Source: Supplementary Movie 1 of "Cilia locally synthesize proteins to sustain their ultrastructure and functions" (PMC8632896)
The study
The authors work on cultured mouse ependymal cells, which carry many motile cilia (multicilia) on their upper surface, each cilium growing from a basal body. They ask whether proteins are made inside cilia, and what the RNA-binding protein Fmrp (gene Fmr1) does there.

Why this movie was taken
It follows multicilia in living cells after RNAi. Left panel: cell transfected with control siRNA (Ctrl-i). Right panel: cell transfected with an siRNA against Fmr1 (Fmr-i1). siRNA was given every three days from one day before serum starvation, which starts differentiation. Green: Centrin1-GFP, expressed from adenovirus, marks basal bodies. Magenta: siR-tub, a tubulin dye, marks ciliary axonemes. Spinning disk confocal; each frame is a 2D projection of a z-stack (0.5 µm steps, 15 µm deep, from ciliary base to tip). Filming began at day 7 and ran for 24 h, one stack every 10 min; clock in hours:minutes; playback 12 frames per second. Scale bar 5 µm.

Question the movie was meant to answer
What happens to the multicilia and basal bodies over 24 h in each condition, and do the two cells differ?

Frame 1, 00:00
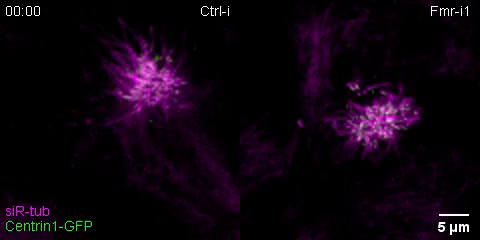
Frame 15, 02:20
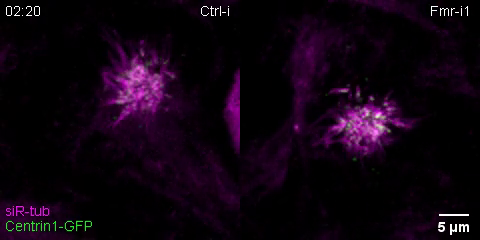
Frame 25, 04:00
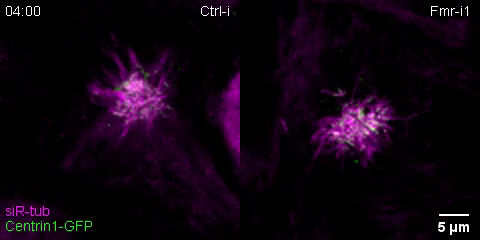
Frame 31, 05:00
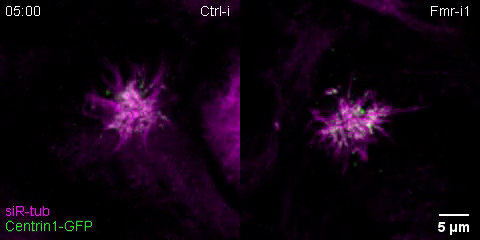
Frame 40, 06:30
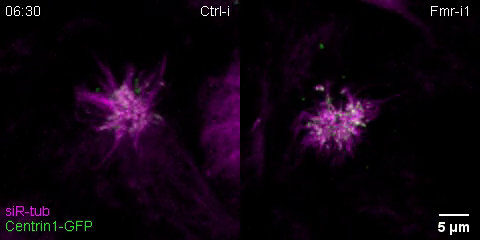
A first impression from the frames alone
Non-ciliary siR-tub fades before the cilia clearly shorten. Seen: fibre bands beside the knockdown tuft are distinct until about 02:40, weak by 04:00-06:10 and nearly absent by 08:00-11:00. The tuft still throws out long cilia at 06:50. Control cytoplasm keeps its label. The summary noted the fading, but not that it comes first. Inference: either dye is lost across the field, which would exaggerate the ciliary decline, or cytoplasmic microtubules decline before axonemes, which would make shortening downstream of a wider tubulin change. Some fibres may belong to other cells, which would favour a field-wide dye or focus cause.

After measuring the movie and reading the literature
Background tubulin dye fades hours before cilia shorten
In the one knockdown field filmed, dye-marked fibres around the ciliary tuft fade about five hours before the cilia clearly shrink; the cause is untested, and a dye or imaging-depth effect is somewhat more likely than an early loss of the cells' internal skeleton.

The test that would settle this finding, a second tubulin marker or the raw z-stacks, cannot be run here. What can be said is about order, in one knockdown field and one control field.

The order is real. In the Fmrp-depleted field, siR-tub outside the ciliary tuft halves by 7.2 h and the ciliary periphery by 12.7 h; for pixels of equal brightness the times are 5.0 and 16.2 h. All 4 knockdown sectors halve, at 6.0-9.5 h, and 0 of 4 control sectors do in 24 h.

Faint signal drops below a black cut-off sooner, and that contributes. Alone it is a poor account: brightness slopes are 0.43 outside against 0.90 in the tuft at 8 h with one reference window and 0.49 against 0.87 with another, while the control stays at 0.85-1.19. Still, a single gain-plus-offset model is roughly adequate by 8 h, so I leave it some weight.

The fading fibres lie mostly at a distance and appear to belong to neighbours. One solitary cilium keeps its label to about 12 h as the band beside it goes, then fades. So cilia outlast the fibres in the tuft and in the one other cilium available.

Why is untested. The dye is a reversible taxane conjugate loaded for 1 h, and a related non-covalent probe washes out of living cells; axonemes may hold it longest. Against this, the control shows no net loss. Depth also matters: control background triples and returns, roughly when printed side views show its basal bodies higher above the stack floor (by eye). Yet in the knockdown basal-body green rises 2.3-fold, which argues against sinking. An early loss of cytoplasmic microtubules, at about 22%, is not excluded; siRNA reached the whole dish, so fading neighbours do not rule it out.

The suggestion that dye loss exaggerates ciliary decline finds little support in this cell: the core is as bright at 16-17 h as at the start while the periphery has halved, and side views show shorter cilia. The suggestion that shortening lies downstream of a wider tubulin change is untested.

The source figure shows the faint fibres at 03:40-10:10 and none by 14:30, without comment. The other movie cannot test it. The searches returned no report of this order in degenerating multicilia. I judge an imaging cause more likely than not and cannot say which. The useful point is a caution: cytoplasmic siR-tub in this movie should not be read as microtubule content.

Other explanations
Depth or cell movement (about 30%, the other imaging cause). FOR: in Fig. 5f x-z views basal bodies sit at or near the stack floor, so little cytoplasm is imaged; in the control they stand higher at 07:30-11:10 than at 00:00, 02:50, 19:30 and 24:00 (by eye, 7 printed times), roughly when control background peaks. AGAINST: knockdown basal-body green rises 2.3-fold (57 to 132-143), tuft height over the floor does not clearly drop, and green puncta outside the tuft remain visible. Rising GFP expression could mask sinking.
Real decline of cytoplasmic microtubules before axonemes (about 22%). FOR: 5 h lag, compartment-specific slope, absent in the control field. AGAINST: apparent neighbours fade too, although siRNA was given to the whole dish; one field; no independent tubulin marker.
One uniform bleaching, gain or black-level change (about 10%). FOR: clipping exaggerates loss of faint signal; core falls about 13% at 5 h; a uniform model is roughly adequate by 8 h. AGAINST: outside slope about half the tuft slope with either reference.
Defocus or cell death (about 6%). AGAINST: tuft sharpness kept, 0.13-0.14 to 0.15-0.16; nuclei and Zo-1 reported normal in day-12 degenerated cells.

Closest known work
Nearest opened: PMC8632896 (source), same movie; reports ciliary shortening. What is left as new is only the order and its timing (outside signal first, by about 5 h), in one field. PMC12701065 (opened): non-covalent SiR-cabazitaxel is washed out of live cells while a covalent version stays; same class of dye, but U-2 OS, forced washing, no cilia. PMC8609524 (opened): HMSiR-tubulin probes; slow exchange, verapamil without effect. PMC10561824 (opened): in Chlamydomonas, cytoplasmic microtubules depolymerise separately from ciliary shedding; uncoupled pools too, but acute deciliation in an alga. PMC6479064 (abstract only): axonemal tubulins are unusually stable. PMC12528152 (abstract only): altered alpha-tubulin modifications in Fmr1-knockout hippocampus; no cilia.

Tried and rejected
Against my reading: the control field shows no dye loss (0 of 4 sectors, slopes 0.85-1.19), so I lowered selective dye loss from 45% to 32%. Knockdown basal-body green rises instead of falling, against sinking. A uniform gain-plus-offset model is roughly adequate by 8 h, so it is not fully excluded; the quantile slopes speak against it as sole cause. Sectors do not halve together (6.0-9.5 h), and moving cells may contribute. Detrended correlations between panels are -0.04 to 0.23: no evidence of shared illumination wobble. First tracking pass used magenta only and was replaced by Centrin1-GFP tracking. The first reader's steady control cytoplasm was not upheld. Basal-body height was judged by eye from the printed figure.

